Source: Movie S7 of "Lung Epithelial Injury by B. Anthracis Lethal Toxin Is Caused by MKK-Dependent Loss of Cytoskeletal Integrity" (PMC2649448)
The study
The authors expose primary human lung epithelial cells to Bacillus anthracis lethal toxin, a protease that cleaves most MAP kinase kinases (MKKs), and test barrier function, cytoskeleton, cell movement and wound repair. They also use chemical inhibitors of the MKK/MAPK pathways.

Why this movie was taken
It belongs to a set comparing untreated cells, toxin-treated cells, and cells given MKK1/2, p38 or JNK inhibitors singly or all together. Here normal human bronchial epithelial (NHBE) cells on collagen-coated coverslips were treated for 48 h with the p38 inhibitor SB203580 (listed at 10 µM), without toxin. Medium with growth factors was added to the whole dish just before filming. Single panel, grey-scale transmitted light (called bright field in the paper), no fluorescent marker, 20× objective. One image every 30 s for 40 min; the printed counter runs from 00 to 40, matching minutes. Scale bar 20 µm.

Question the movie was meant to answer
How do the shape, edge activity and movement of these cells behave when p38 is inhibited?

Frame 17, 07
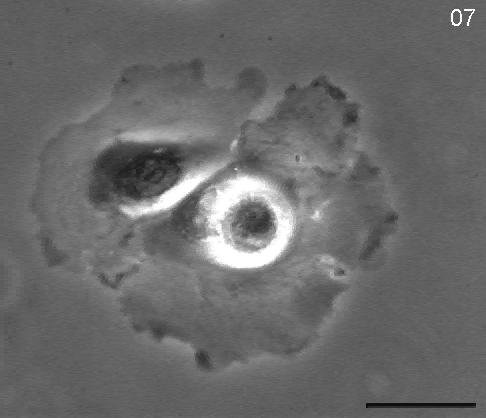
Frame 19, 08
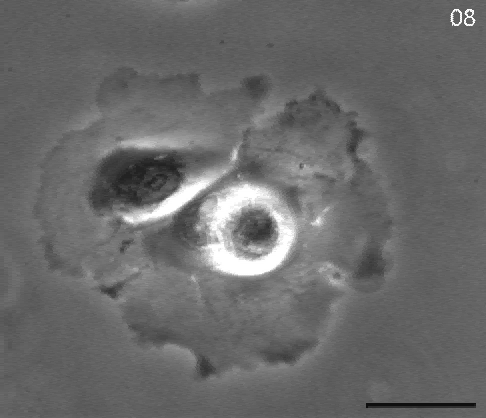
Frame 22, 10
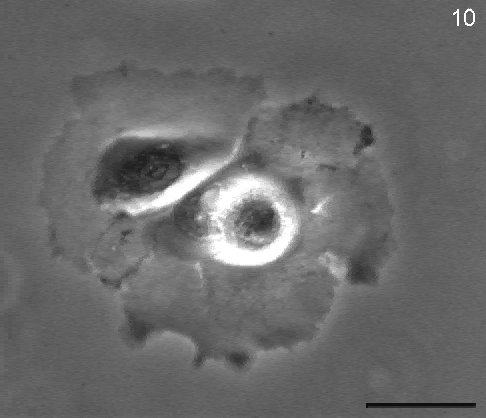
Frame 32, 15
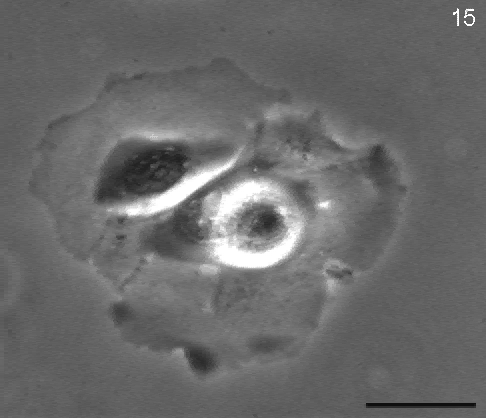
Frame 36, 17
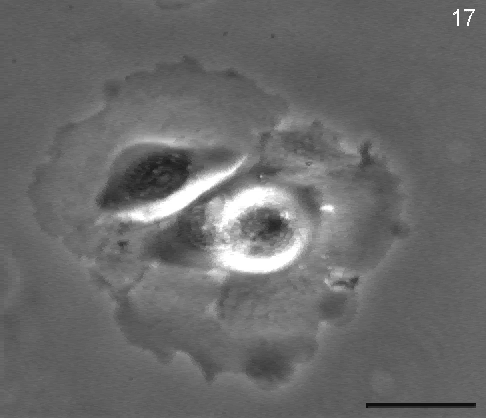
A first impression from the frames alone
Recurrent one-way lateral protrusion waves start near the cell-cell cleft. Frames: smooth lobes repeatedly rise on the low cell's cleft side, slide along the margin away from the cleft, darken into ruffles and collapse near the outer corner (clearest in 14-19, 35-41, 44-53, 62-69 and 74-81). The notes give roughly 3-5 µm/min and intervals of five to nine minutes. Established: lateral edge waves occur in other spreading cells. Unexplained here: every clear wave runs the same way and starts in a similar region beside the contact. Inference: contact, or the refractory state left by lost contact, may act as a pacemaker or one-way block. Whether p38 inhibition matters cannot be told from this movie.

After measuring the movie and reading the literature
Edge bulges travel mostly one way round cell
In one pair of lung cells given a p38 inhibitor, the flatter cell's edge repeatedly sends out bulges that travel mostly in one direction along its free margin, but two single cells with no neighbour in view, in other movies of the same paper, do this along part of their edge too, so contact with a neighbour does not seem necessary.

Two bronchial epithelial cells lie side by side. The flatter one, upper left, has a free margin running from a cleft at upper right to a second contact at lower left. The first reader saw smooth lobes rise on it, slide away from the cleft and collapse as dark ruffles, and proposed that contact acts as a pacemaker or one-way block.

The test that would decide the cause cannot be run here: there is one p38-inhibited pair and no isolated cell in that treatment. Nor is there any actin, Rac or adhesion marker.

The travelling lobes are real. Unwrapping the margin gives diagonal bands. Crests move at about 2-3.6 µm/min and pass a point on the upper margin every 4-9 min. Movement away from the upper cleft dominates: 10 of 13 tracks longer than 5 µm, or about 6 of 8 waves once fragments are joined, which alone is weak. The whole-margin velocity correlation is firmer (z=5.2, 0 of 200 surrogates), though it comes from one cell.

Three details need correction. One lobe splits at frames 47-50 and half of it moves towards the cleft. Four of five measured starts lie 18-22 µm from the cleft, while a lobe beside it in frames 14-20 stays put. Two crests run past the outer corner to near the lower-left contact. The same waves leave one contact and approach another.

The two traced cells with no neighbour in view behave similarly along part of their edge. In S5, on its right margin, all nine longer tracks run one way (z=5.3). In S4 the upper-left margin carries two long crests the same way, one lasting frames 7-44. I chose those arcs after seeing the kymographs; elsewhere on the same cells directions are mixed (7 v 5, 6 v 7, 8 v 5; 3 v 3). S6 leans the other way on one arc and back on another, and the untreated S3 cell has balanced counts. Contact therefore looks unnecessary; whether it can bias direction remains open, as does any role of p38.

The best account is an excitable edge supporting lateral protrusion waves, with recovery behind each crest or local geometry keeping later waves on course. That is inference.

The paper describes highly mobile, randomly oriented protrusions and shows a still of this pair in Figure 4B; I found no mention of travelling waves. Lateral edge waves are established, in fibroblasts several times faster, as are splitting, travelling bulges. This is a slow example of a known kind. Only the repeated direction merits follow-up, with more cells.

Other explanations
1. Contact as necessary pacemaker or one-way block (reader): about 10%. For: one start about 5 µm from the cleft; most waves rise on the cleft half. Against: 2 of 2 cells without a neighbour in view, four of five starts 18-22 µm away, a stationary cleft-side lobe and a branch running towards the cleft. Contact could still set the sign of the direction in this pair; one pair cannot test that.
2. Geometry or local adhesion guides the waves: about 30%, compatible with the best account. For: starts cluster at 102-119°. No adhesion marker, so untested.
3. Fixed handedness: about 5%. Counter-clockwise in selected arcs of S4, S5, S7; clockwise in S6 (z=-3.3) and part of S3 (z=-2.8; first 45 frames). Not supported, but cells are too few to exclude it.
4. Effect of p38 inhibition: cannot be told. One p38-only movie, one untreated cell; the untreated S3 cell shows no large lobes by eye, toxin and triple-inhibitor cells do.
5. Lobes cycling in place at random: <2%; counter to the block-shift null in S7 and to the frames themselves.
6. Drift, focus or compression: <2%.

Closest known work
Nearest opened: PMC2581916 (passages), edge-velocity maps of spreading fibroblasts. Same: laterally moving regions of edge activity, sometimes round the whole circumference (90-100 µm). Different: contractions of seconds, about 0.38 µm/s (23 µm/min, some seven-fold faster); no neighbour.
PMC3914813 (passages), model of transient lamellipodia; cites lateral waves round spreading cells (Döbereiner 2006) and bulges that split and travel laterally in different directions (Machacek and Danuser 2006), lamellipodial cycles of about 10 min, and excitable spread. Same: travelling, splitting lobes on a minutes scale. Different: no persistent one-way direction in the passages read. The two cited originals were not opened.
Abstract openings only: PMC7380942, PMC3305346, PMC12387757 on epithelial chirality. Review PMC3542403 not available.
Left as new: only the same direction kept through several slow waves on one stretch of edge, in bronchial cells.

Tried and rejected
The first margin tracer hugged the image border and was discarded; later ones were checked by overlay but still fail in places: S3 at the neighbour and after retraction, S4 at frames 1, 45 and 80, S5 at frame 80, and the raised cell of S7 at about 0-50° and 290-345°. The raised cell's tracks were 5 counter-clockwise v 8 clockwise and z=1.9: contradictory, so not used. Its better traced arc 225-290° shows no bias (0.05). Two phase-correlation strips gave absurd shifts. S3 track counts are balanced (4 v 3, 3 v 3, 4 v 3, 5 v 6), although one arc gave z=-2.8; S6 is 5 v 1 counter-clockwise on 270-390°, against its clockwise bias elsewhere. S8 was seen only in stills. Three further literature searches gave nothing closer; they match titles and abstracts only.

